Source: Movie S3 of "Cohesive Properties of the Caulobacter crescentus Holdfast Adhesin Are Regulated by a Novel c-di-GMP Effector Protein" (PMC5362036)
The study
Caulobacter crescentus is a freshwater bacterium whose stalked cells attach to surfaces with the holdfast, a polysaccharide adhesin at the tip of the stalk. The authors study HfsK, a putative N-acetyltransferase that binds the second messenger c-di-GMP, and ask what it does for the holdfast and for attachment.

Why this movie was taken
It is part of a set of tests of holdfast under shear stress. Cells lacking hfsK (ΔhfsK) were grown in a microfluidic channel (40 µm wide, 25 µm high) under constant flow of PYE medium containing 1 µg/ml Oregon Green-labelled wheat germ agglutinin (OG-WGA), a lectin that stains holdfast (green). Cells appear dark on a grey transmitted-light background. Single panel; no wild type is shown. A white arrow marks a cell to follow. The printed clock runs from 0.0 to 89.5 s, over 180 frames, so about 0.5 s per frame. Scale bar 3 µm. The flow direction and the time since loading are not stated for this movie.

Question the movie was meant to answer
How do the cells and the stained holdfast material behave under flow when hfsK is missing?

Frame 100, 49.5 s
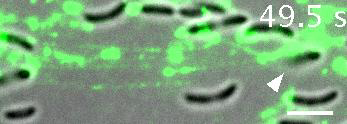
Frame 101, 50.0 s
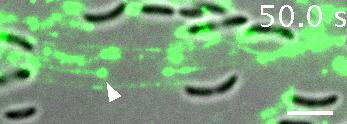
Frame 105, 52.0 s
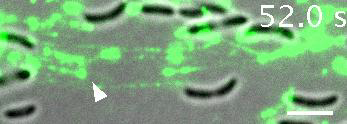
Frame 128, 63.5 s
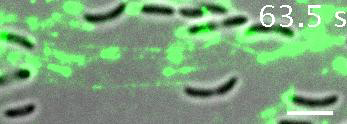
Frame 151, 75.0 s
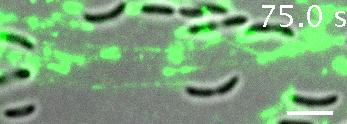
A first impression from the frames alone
A compact terminal blob is already present in the first frame after release, then merges into the rod. Seen: at 50.0 s the free end is a round, bright mass on a much thinner, fainter strand; by about 66 s the strand has thickened and the object is a nearly uniform rod with a rounded end. Inference: a uniformly stretched elastic thread would not obviously make a bulb. The blob may be the original holdfast body torn from the stalk tip, which would place the failure at the holdfast-envelope anchor. It may instead be thread material gathered by recoil after a mid-thread break. The two point to different defects, anchoring or cohesion. The blurred, lifted pole hid any spot it carried before the loss.

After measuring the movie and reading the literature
Snapped adhesive thread carries a blob, then shortens
In the single event filmed, a mutant Caulobacter cell is swept off its long glue thread, which snaps back with a bright blob at its free end and shortens to a stubby rod; the thread was already lumpy before it broke, so the blob may be gathered thread material, a clump from the cell's pole, or both.

This rests on one release in one movie; no second was detected in S3, and the two other movies cannot test it. The departing cell is never seen, so the place and cause of the break are untested.

Caulobacter cells lacking HfsK make a holdfast that draws out into threads under flow. In Movie S3 a dangling cell is present in frame 100 and gone in frame 101, when a labelled thread appears in focus upstream, tethered at its left end.

The observation holds. In frame 101 the free end is a round mass 8 px wide on a strand mostly 4 px wide, carrying about half the released signal. The object measures 4.2 µm, then 2.7 µm two seconds later, and about 1.7 µm at the end. By frame 133 it looks like a rod, but about 30% of its pixels are clipped, so the evenness is partly display.

The first reader argued from a uniformly stretched thread. This thread was not uniform. Subtracting frames after the break from frames before it brings out a faint line with lumps, steady for 49 s and lost in one frame. Signal lost along the line roughly equals signal gained by the recoiled object, and sham comparisons give little. Thread beyond x=160 alone held about as much signal as the blob. Movie S1 offers a source for lumps: in its one cell, a compact mass grows at the upstream end and is left behind. I lean, at about 50%, toward a blob made mainly of thread material.

Several results go against this. A blur-matched fit recovers a polar excess of roughly 4-9 thousand units, against 14 thousand for the blob, replacing a first box estimate near zero. The excess does not follow the cell's wobble, so I could not dismiss it as halo. My expected tip-to-anchor order of thickening was not clean: the bin nearest the anchor rose out of turn. Clipping may hide mass, and distal thread may have left with the cell. A dominant torn-off holdfast stays at about 30%, and anchoring versus cohesion failure stays open.

The source paper already reports the event: filaments bounce back like a rubber band, and the legend names the condensed holdfast after rupture. Figs 2C and 5E show dotted threads, and Fig S2I with the text addresses where ruptures fall. Streamer recoil, two-regime pilus contraction and end-blobs of liquid filaments are known. What is left is the bulb-then-rod sequence and the earlier lumps, not described in the passages read: a modest detail of a reported behaviour.

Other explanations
1. Holdfast body torn from the pole is the main part of the blob (about 30%). For: pole excess of 4-9k or more that does not track cell wobble; compact at first sight; in the source paper larger holdfasts often rupture between adhesin and cell body (Fig S2I). Against: signal lost along the thread alone nearly balances the gain, though clipping weakens this. 
2. Uniform thread recoil with no earlier lumps (about 5%). Against: lumps seen before the break. 
3. Capillary-type end blob (about 5%): a check is only an analogy; a hydrated gel in water should have very low interfacial tension (inference). 
4. Focus or display artefact (about 10%). The lifted thread drops into focus, which exaggerates sudden brightness, and clipping exaggerates the even rod. Against: the thick end on a thinner neck persists over many frames. 
Anchoring versus cohesion failure cannot be decided.

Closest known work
Nearest: PMC5362036 (source, opened by passages): the same event; recoil and condensation are stated. Left as new: only the bulb-then-rod sequence and the lumps on this thread before the break, in one event. 
PMC8449245 (opened by passages): Hirschia baltica ΔhfsH holdfast forms thread-like fibres with flow off; no rupture or recoil in passages read. 
PMC5801468 (opened by passages): purified wild-type holdfast has a stiff elastic core and soft brush; no threads. 
PMC4997318 (opened by passages): multicellular streamers fail by local necking and recoil when flow stops; no terminal bulb in passages read. 
PMC3683016 (opened by passages): E. coli pili contract in a fast then a slow regime when flow falls; no visible thread or bulb. 
PMC6820550 (opened by passages): recoiling liquid filaments gather an end blob, by capillarity. 
PMC12377632 (opened by passages): tethered DNA in flow; no post-rupture bulb in passages read. 
PMC6707917 and PMC3689610: search results only, not opened.

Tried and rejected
A first box measurement found almost no signal at the pole (0.4-1.5k). I withdrew it as an exclusion: blur grows toward the cell, and blur-matched fits find several thousand units. I tested whether that excess is cell halo by correlating it with cell wobble: 0.05, no support. I had proposed that thickening runs from the free end to the anchor; the half-rise test did not give a clean order, so I dropped that claim. Arrow-frame compression contaminated some boxes, so pre-arrow frames were used for pole fits. No modulus or viscosity was derived because of clipping. No wild-type movie exists, so a control was not possible. Searches returned no closer description, within open-access titles and abstracts.

